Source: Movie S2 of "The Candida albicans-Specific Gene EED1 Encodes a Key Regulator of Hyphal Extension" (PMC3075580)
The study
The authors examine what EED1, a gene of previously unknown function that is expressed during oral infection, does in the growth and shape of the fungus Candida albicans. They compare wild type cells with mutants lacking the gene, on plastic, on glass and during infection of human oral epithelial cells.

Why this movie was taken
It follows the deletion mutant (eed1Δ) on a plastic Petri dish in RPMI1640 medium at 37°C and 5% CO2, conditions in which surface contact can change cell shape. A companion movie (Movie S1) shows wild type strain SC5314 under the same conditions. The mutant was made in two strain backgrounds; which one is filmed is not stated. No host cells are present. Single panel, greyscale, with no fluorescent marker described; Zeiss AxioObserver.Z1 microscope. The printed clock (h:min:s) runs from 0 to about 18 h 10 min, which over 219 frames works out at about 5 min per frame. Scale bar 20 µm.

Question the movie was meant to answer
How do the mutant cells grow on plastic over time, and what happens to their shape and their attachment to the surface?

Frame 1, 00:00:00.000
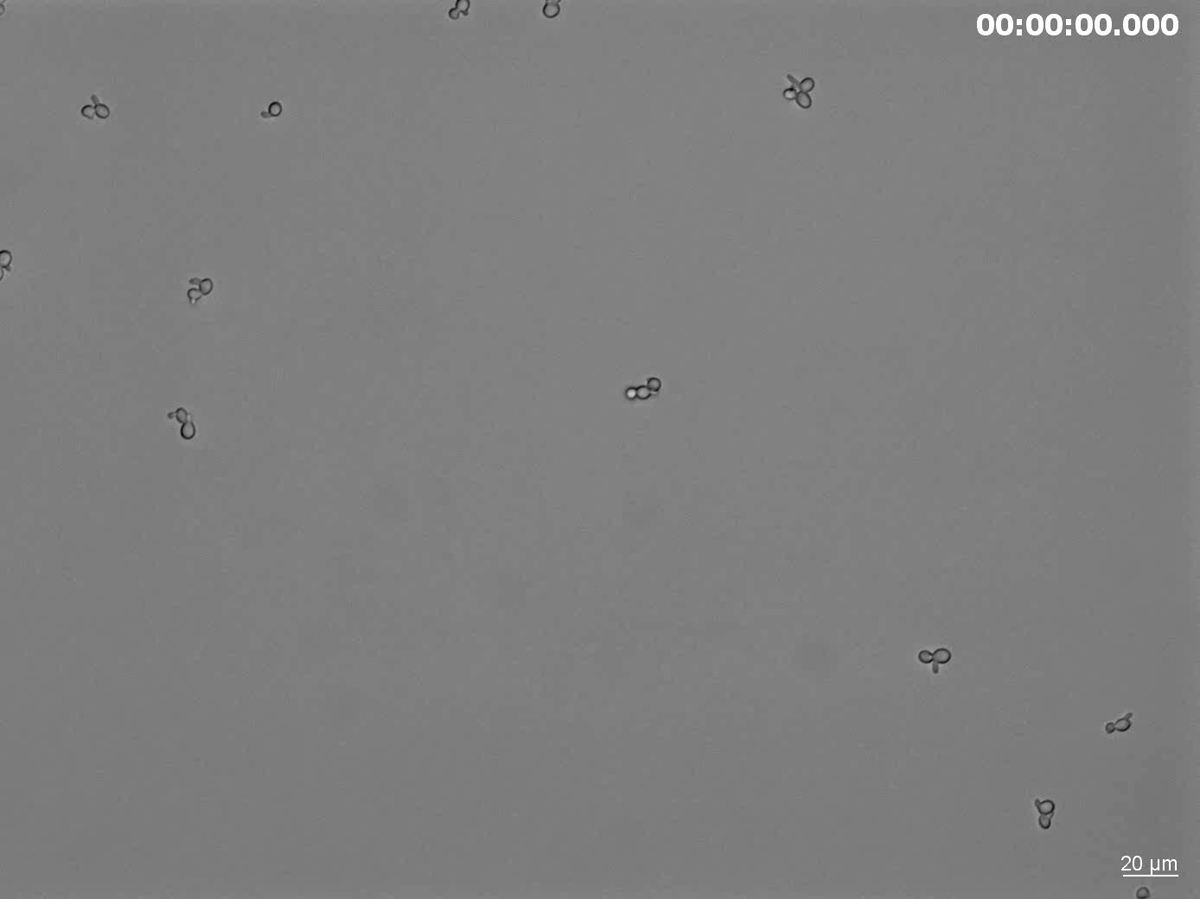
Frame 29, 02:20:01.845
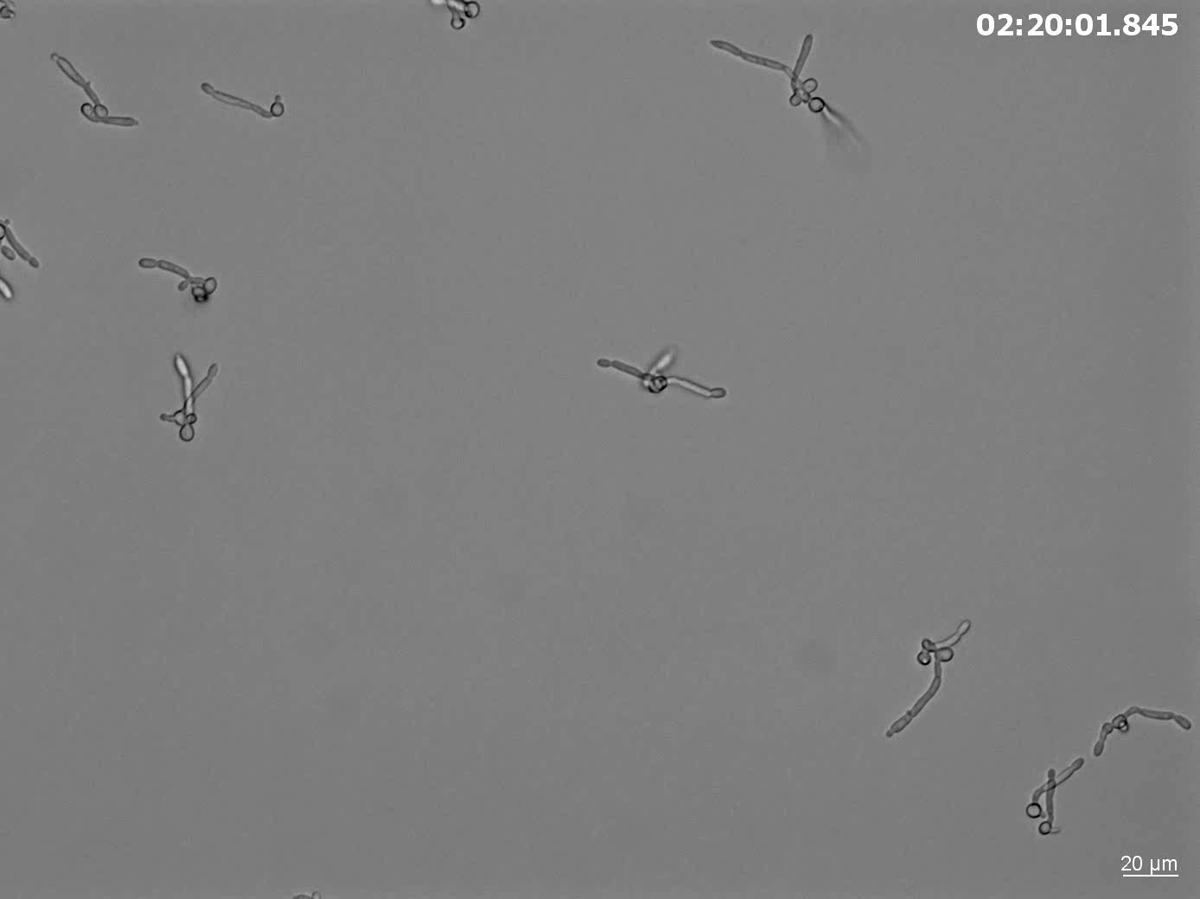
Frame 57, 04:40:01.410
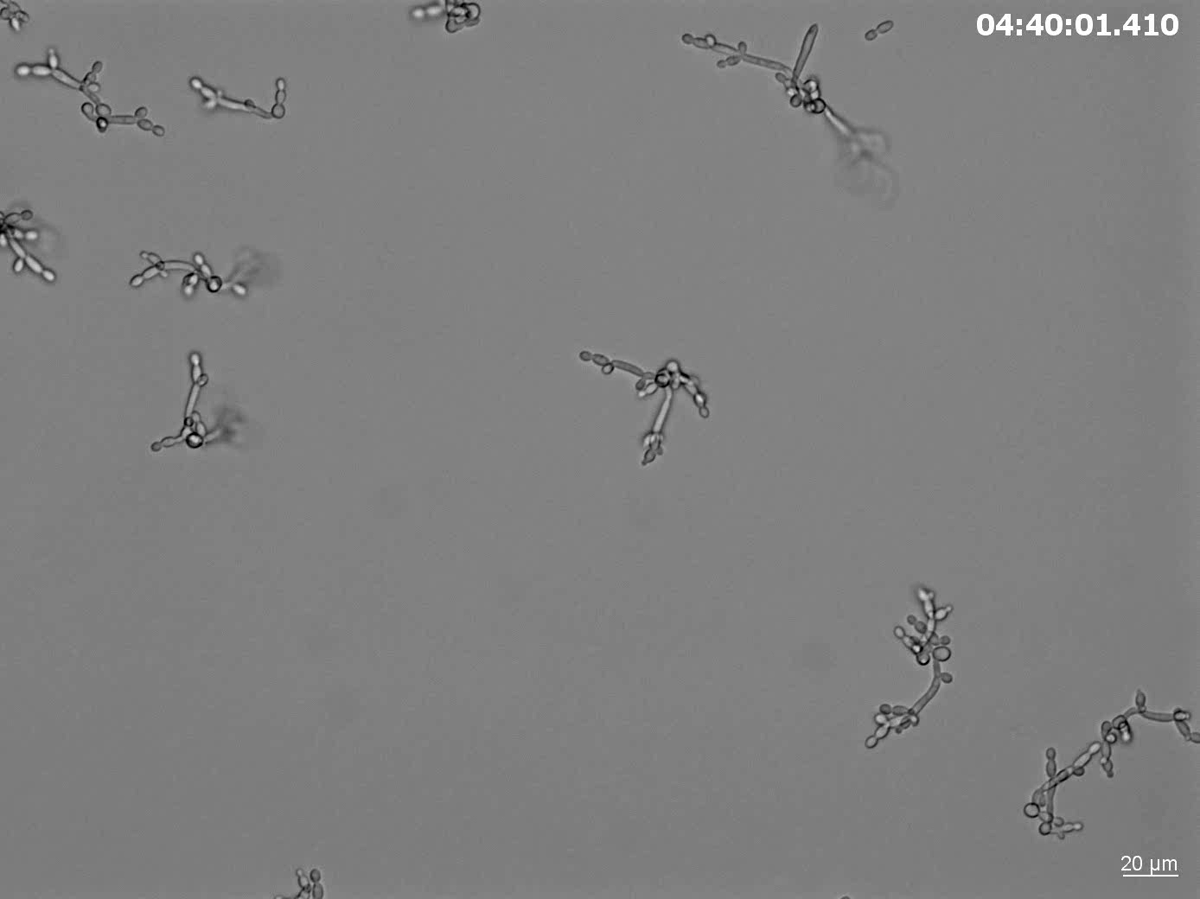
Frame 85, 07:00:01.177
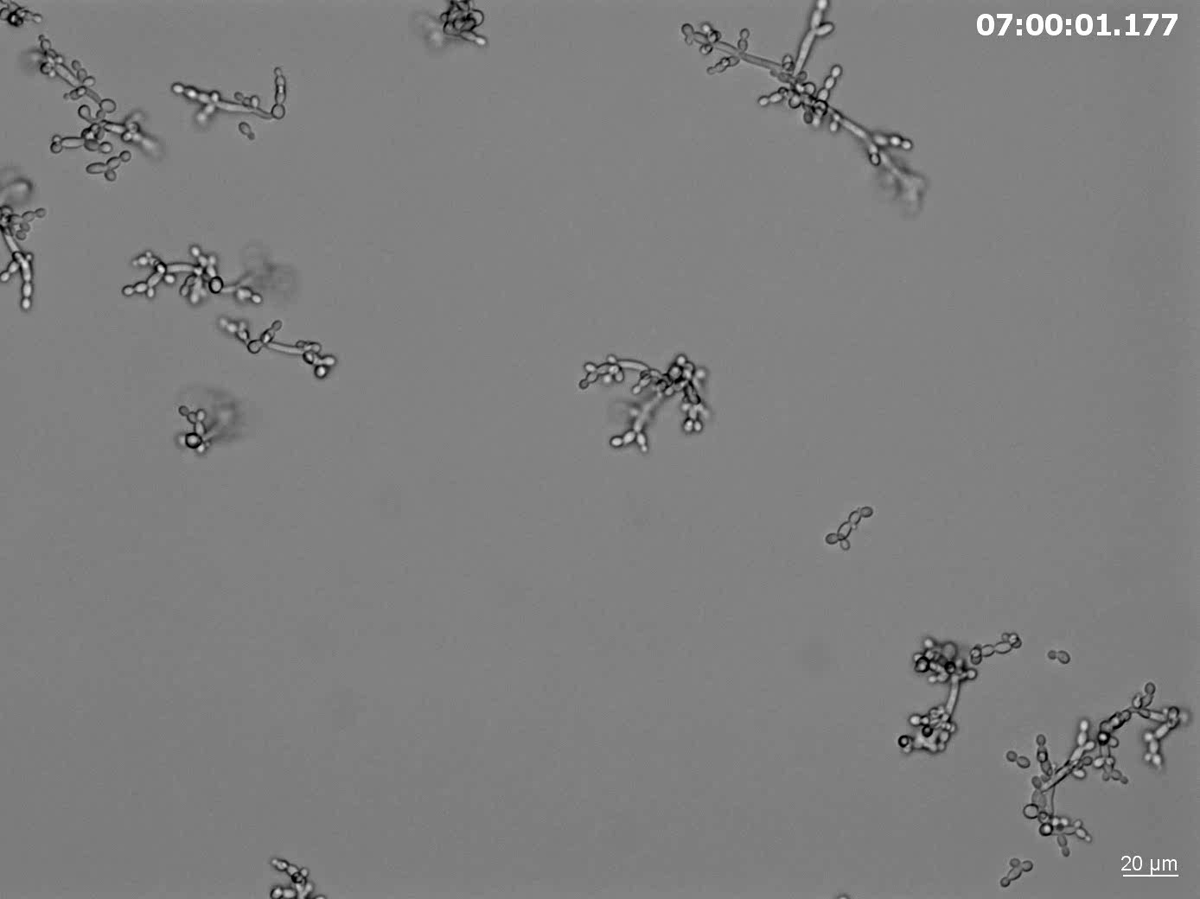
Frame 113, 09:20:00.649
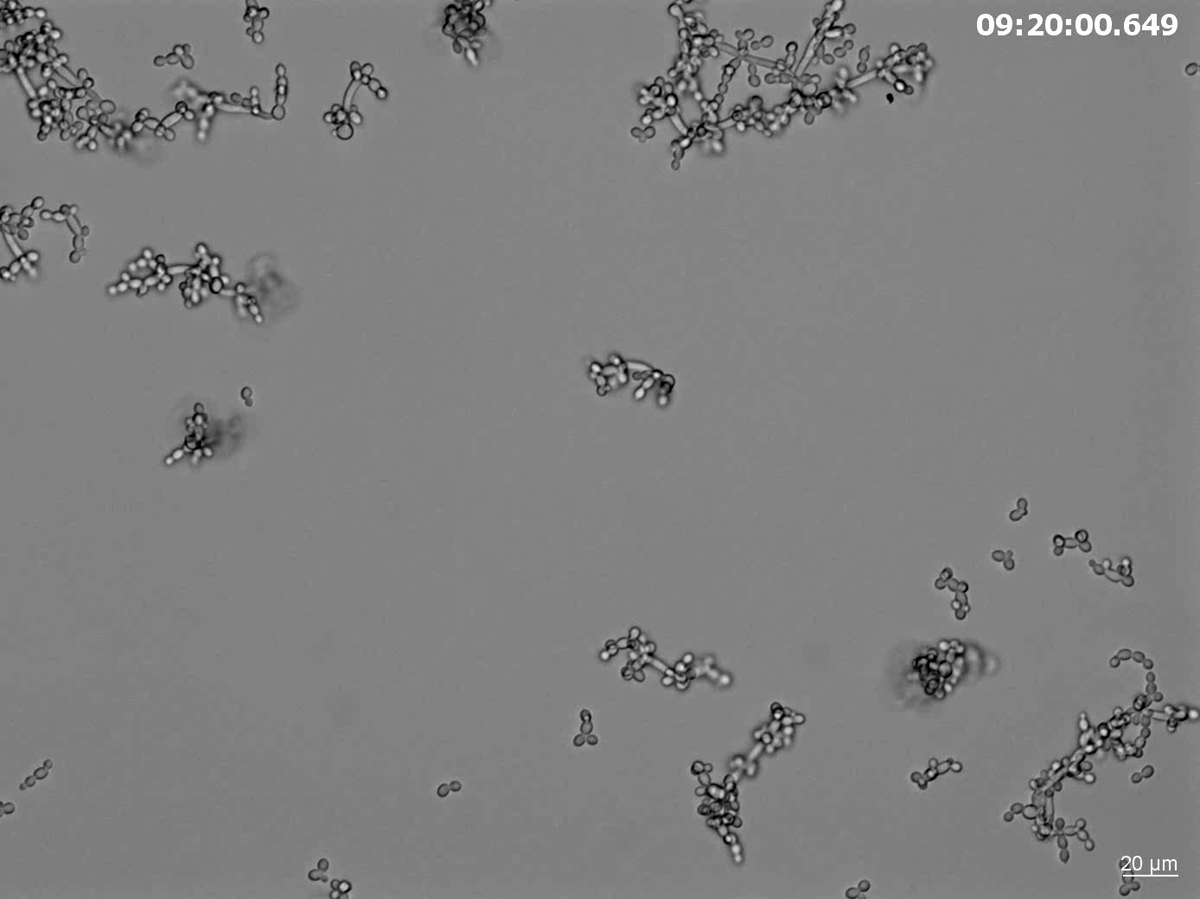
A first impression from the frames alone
Arms of the central cluster swing toward the upstream side, opposite to what passive flow would do. Between about 3 h 35 min and 5 h 10 min the arm pointing right turns clockwise to point downward and then down-left, with a second arm following it. The few free cells visible near that period (the pair leaving the upper cluster, then the chain from the lower margin) move upward or up and to the right. A hinged arm in that flow should trail the other way. New buds crowding the shared base could lever the arms apart, so growth force may drive this swing; that is a guess. Later swings in the notes are mostly downstream, so two mechanisms may operate.

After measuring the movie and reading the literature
Two joined fungal arms turn half a circle
In one of eight clusters of a Candida albicans mutant, two arms turned together through about 180 degrees in 85 minutes while a third arm held still, mostly against the drift of the few free cells; what drove the turn was not tested.

Flow at the hinge and depth could not be measured, and bud timing could not be resolved, so the cause of this movement stays open.

The eed1 mutant first makes germ tubes that hold to plastic, then buds yeast cells and loses its grip (source). During that change, one of eight clusters in view makes a striking movement.

What is seen. Between 3 h 40 and 5 h 05 the long arm of the central cluster turns 181 degrees clockwise, with 17 of 17 steps the same way. Its visible length stays 84-89 px, so it sweeps in the image plane. A second arm turns with it at a nearly constant angle of about 85 degrees, range 72-91. The left arm holds still until frame 59, and stage drift is negligible. Two arms therefore turn as one body on an anchored base. The first reader saw the swing correctly, but the suggestion that buds lever the arms apart fails, since the angle between them does not open.

Is it against the flow? With the headings of three tracers, 124 to 181 of the 181 degrees oppose the expected torque. But only one tracer spans most of the swing. It is far away, and it moves less per frame than my estimate of Brownian motion. 'Opposite to passive flow' is likely for the field as a whole but unproven at the hinge.

What drives it (untested). Growth contact at the base is my leading guess, at about 40%. The direction reverses as a bud becomes visible at the left arm's base. The turn ends when a bud presses on that arm, which alone changes focus. Against this, the bud grows only about 1.5 um while the contact would travel 5-6 um (by eye), it may have been merely uncovered, and seven other clusters did not swing then. Local flow past a loosened joint stands at about 35%. The joint looks stiff in frames 63-73, but the measurement before the swing is too noisy to say.

Repeat. The wild type movie shows no half turn in the part inspected. One filament there lifts as a new germ tube emerges, then turns 40-50 degrees. Nothing here ties the swing to EED1.

The paper reports lost adherence; its text on plastic growth and Figures 1, 2, 4, 5 and 9 do not describe turning. The closest other paper opened has trapped yeast pivoting downstream under imposed flow (PMC8973578). What is new is one measured half turn, of modest interest. Beads and z-stacks at the hinge would decide the cause.

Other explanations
1. Local or changing flow past a loosened joint, about 35%. For: tracer speeds (13-27 px/frame) match tip speed (about 16); only one distant tracer during the swing. Against: the available headings oppose 124-181 of 181 deg; only a uniform heading near -150 deg would drive it throughout; the arm then pointed nearly upstream in frames 62-70.
2. Release of strain stored in the earlier counter-turn, about 12%. For: reversal at frame 45-46. Against: the swing is four times the wind-up and lasts 85 min.
3. Brownian turning of a loose joint, about 8%. For: expected size per frame (15 deg) is enough. Against: 17 of 17 steps have one sign, though the event was picked because it was striking.
4. Tilt seen in projection, about 5%. Against: reach 84-89 px. The second arm did come down into focus before frame 45, so some depth change preceded the swing.
5. Stage drift or refocusing: excluded.

Rejected: buds levering the two arms apart. The angle between them does not open.

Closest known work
Nearest is the source itself, PMC3075580 (opened): same movie, reports lost adherence and release. Left as new: only that one assembly made a near-rigid half turn before its left arm lifted or tilted.
PMC8973578 (opened, keyword passages): held diploid yeast rotate so that buds point downstream; same kind of pivoting, but flow is imposed and the sense is downstream.
PMC6707306 (opened, keyword passages): C. albicans rolls under flow, then adheres or disperses; free rolling, no pivoting arm.
PMC5715965 (opened, keyword passages): detachment of hyphal and yeast cells in a flow cell; no pivot found.
PMC2647545 (opened, keyword passages): early biofilm detachment; no pivot found.
PMC7643834 (opened, keyword passages): AFM of hyphae; no turning found.
PMC8222383 (not opened; abstract opening only): eed1 strain and virulence.
Seven searches gave no direct report; they reach only open titles and abstracts.

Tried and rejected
- Tilt, drift and global refocus tested and rejected.
- Arms spreading apart tested and rejected.
- Tracer flow re-measured: early and late tracers are straight and fast enough to trust; the one during the swing is within Brownian size.
- Bud timing: not resolvable. Bud size: too small to drive the whole turn.
- Joint stiffness: mixed, clear only in frames 63-73.
- First array load failed for memory, redone. First tracker misread the second arm, replaced. The lower left kymograph centre missed its cluster and was not used.

